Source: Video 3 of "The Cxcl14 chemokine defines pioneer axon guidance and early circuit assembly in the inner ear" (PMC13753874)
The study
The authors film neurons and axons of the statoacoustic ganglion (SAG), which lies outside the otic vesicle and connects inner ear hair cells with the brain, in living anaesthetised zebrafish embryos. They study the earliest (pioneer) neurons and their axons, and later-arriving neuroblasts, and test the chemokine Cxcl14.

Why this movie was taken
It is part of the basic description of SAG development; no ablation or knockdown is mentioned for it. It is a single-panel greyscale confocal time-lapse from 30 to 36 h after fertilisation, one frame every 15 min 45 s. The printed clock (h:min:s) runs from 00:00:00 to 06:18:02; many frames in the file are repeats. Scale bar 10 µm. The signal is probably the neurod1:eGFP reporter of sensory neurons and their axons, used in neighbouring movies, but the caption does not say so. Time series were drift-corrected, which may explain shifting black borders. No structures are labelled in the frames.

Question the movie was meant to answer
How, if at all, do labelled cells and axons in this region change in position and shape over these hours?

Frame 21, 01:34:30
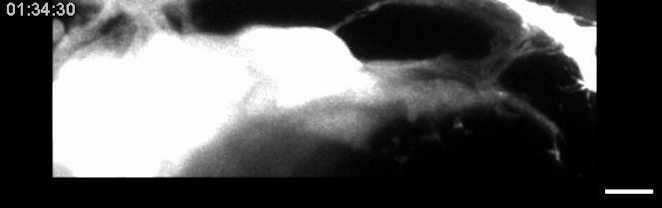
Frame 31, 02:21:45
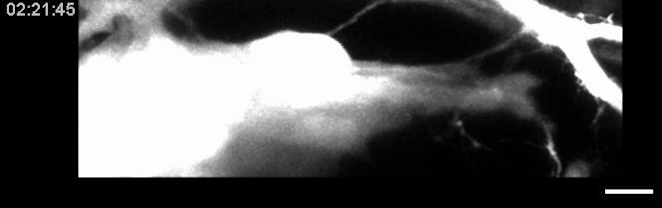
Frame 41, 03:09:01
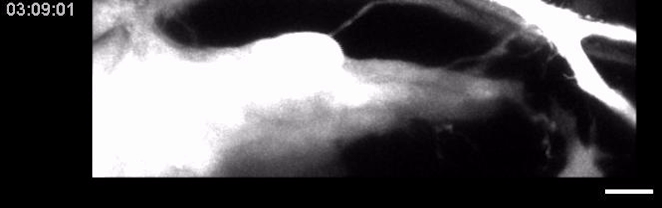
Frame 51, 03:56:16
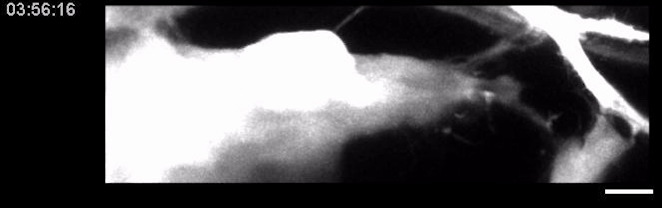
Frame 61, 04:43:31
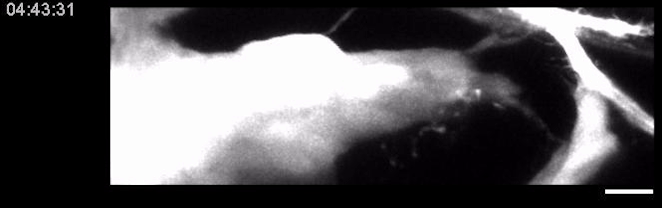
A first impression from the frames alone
The ganglion seems to exchange a direct nerve link for an indirect one: SAG–pLL strands vanish while fibre, outlying body and nerve join up. Seen: a web of strands joins the upper tract to the outer nerve at 01:03-01:50. It is a few separate strands at 02:21-03:24, mainly one by 04:43, and a short dim remnant by 06:18. Over the same period the outlying body reaches the nerve at 03:40 and the distal fibre meets or overlaps the body's flank from 04:43. Together they close a rim around an unlabelled space on the other side. Known: a film of the same embryo is captioned as showing SAG–pLL contact disassembly, so the loss alone is expected. Inference: the loss and the new link may be coupled, by competition for contact, handover of axons or changing adhesion. They may also be independent events.

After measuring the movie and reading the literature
Ear–lateral line link thins without needing a replacement
In one filmed zebrafish embryo, temporary strands between the inner-ear ganglion and the lateral-line nerve merge into one and later vanish while a neighbouring labelled cell group joins the same nerve, but one other embryo shows the same thinning with no such group in view, so the idea of an exchange is not supported and its cause is untested.

What could not be tested comes first: depth (only projections are available), ablation of the outlying body, and repeats of the whole sequence, which is seen in one embryo. The one test that could be run, thinning without the body, went against the exchange idea (1 of 1 embryo).

The first reader saw strands between the statoacoustic ganglion (SAG) and an outer nerve fade while an outlying body joined that nerve and touched the SAG's distal fibre, and suggested an exchange. The ingredients are largely real; the exchange is not supported.

Video 6 appears to be the same embryo, starting about 1 h 18 min later, with the nerve in view and three extra hours (13 of 20 frames agree in automated matching). Times use the Video 3 clock.

The strands first merge. Between 01:18–02:53 and 03:56–04:43 the band narrows in three of three cuts. Total signal is level in two and falls about 18% in the third, so bundling is favoured, with some loss possible. Ridge number fluctuates. The bundle then shortens as the posterior lobe rises. It is not gone at 06:18: a pale link lasts to about 07:40–08:10, with a clear gap by 09:11–09:27.

The body–nerve join is firm: the bridge rises from 20 at 03:24 to 104 at 03:40 and 224 at 04:12. The fibre–body contact appears around 02:06–02:21, is intermittent, and lasts only from 06:02. In projection it may be overlap.

Most bundling precedes or accompanies the solid bridge, and detachment follows by some four hours. Against this reading, fine processes cross by about 02:21–02:53, and the fibre–body contact settles as the last strand wanes. In Video 2, several links reduce to essentially one with no outlying body in view. A second contact was thus not needed for thinning there. Video 2 ends with its last strand intact, so detachment is untested.

The body is probably an epibranchial ganglion (inference): with the same reporter, PMC3170370 describes cells below the otic vesicle moving dorsally and condensing under the pLL ganglion.

The source paper reports the disassembly (Video 6, Fig. S1 legend) and calls such contacts transient. I found no mention of the second contact, but no figure image could be opened. Caption ages conflict (30–36 versus 26–33.5 hpf).

Verdict: strand loss is in the paper, ganglion assembly is known biology, and coupling is an unsupported inference from one embryo. A decisive test is removing the body and timing the last strand's detachment.

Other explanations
Coupled exchange or handover (first reader): about 8%. For: overlap in time, lasting fibre–body link from ~06:02 as the final strand wanes. Against: bundling mostly precedes the solid bridge, ~4 h lag to final loss, and 1 of 1 other embryo thins without a second contact.
Mechanical coupling (the body reshapes nerve and lobe so strands detach): about 5%. For: the nerve edge bends when the body joins. Against: no step in strand signal at that time; tension untested.
Apparent contact from projection of different depths: about 35% for fibre–body, about 10% for body–nerve (overlaps with other readings). For: projection, saturation, intermittent fibre–body bridge. Against: the fibre end stays on the body through ~3 h of late frames; the body–nerve bridge follows visible fine processes.
Strand loss as drift, bleaching or field-of-view artefact: about 3%. Against: nerve in frame throughout Video 6, signal brightens, authors report the loss.
Body is a displaced part of the pLL ganglion: about 15% (identity only). Against: in Videos 1 and 2 the pLL ganglion lies down the nerve at lower right, already joined.

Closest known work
Nearest: PMC13753874 (source; passages read by keyword). Same embryo, reports SAG–pLL contact disassembly. Left over: bundling before detachment and the apparent fibre–body contact, both in one embryo, neither mentioned in the passages read.
PMC3170370 (opened, passages): same neurod:EGFP reporter; epibranchial neuroblasts move dorsally and condense under the pLL ganglion, vagal EGFP from about 28–30 hpf. Same kind of body; no SAG–pLL strands or fibre contact in the passages read.
PMC10651105 (opened, passages): SAG pioneers guide neuroblasts; posterior lobe lost after ablation. No pLL strand loss in the passages read.
PMC6415755 (opened, passages): VII, IX and X sensory axons project to the hindbrain at 4 dpf; later stage.
PMC5478281 (not opened, search abstract): axon zippering in cultured mouse olfactory axons; same kind of bundling, different system.

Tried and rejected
Automatic midline strand counting picked up nerve glow and lobe edge; rejected. The lobe–nerve bridge metric (LN column) failed to detect visible strands; rejected, while the body–nerve column detected the visible join. Plain and high-pass alignment of Videos 3 and 6 was inconclusive; log-intensity matching supports the offset in 13 of 20 frames. My first statement that strand signal does not fall held for the cut nearest the nerve; it falls ~18% in one of three cuts and is now reported so. Videos 4 and 5 are cxcl14 crispants and not controls. Literature searches found no SAG–pLL to SAG–epibranchial exchange; open-access titles and abstracts only.

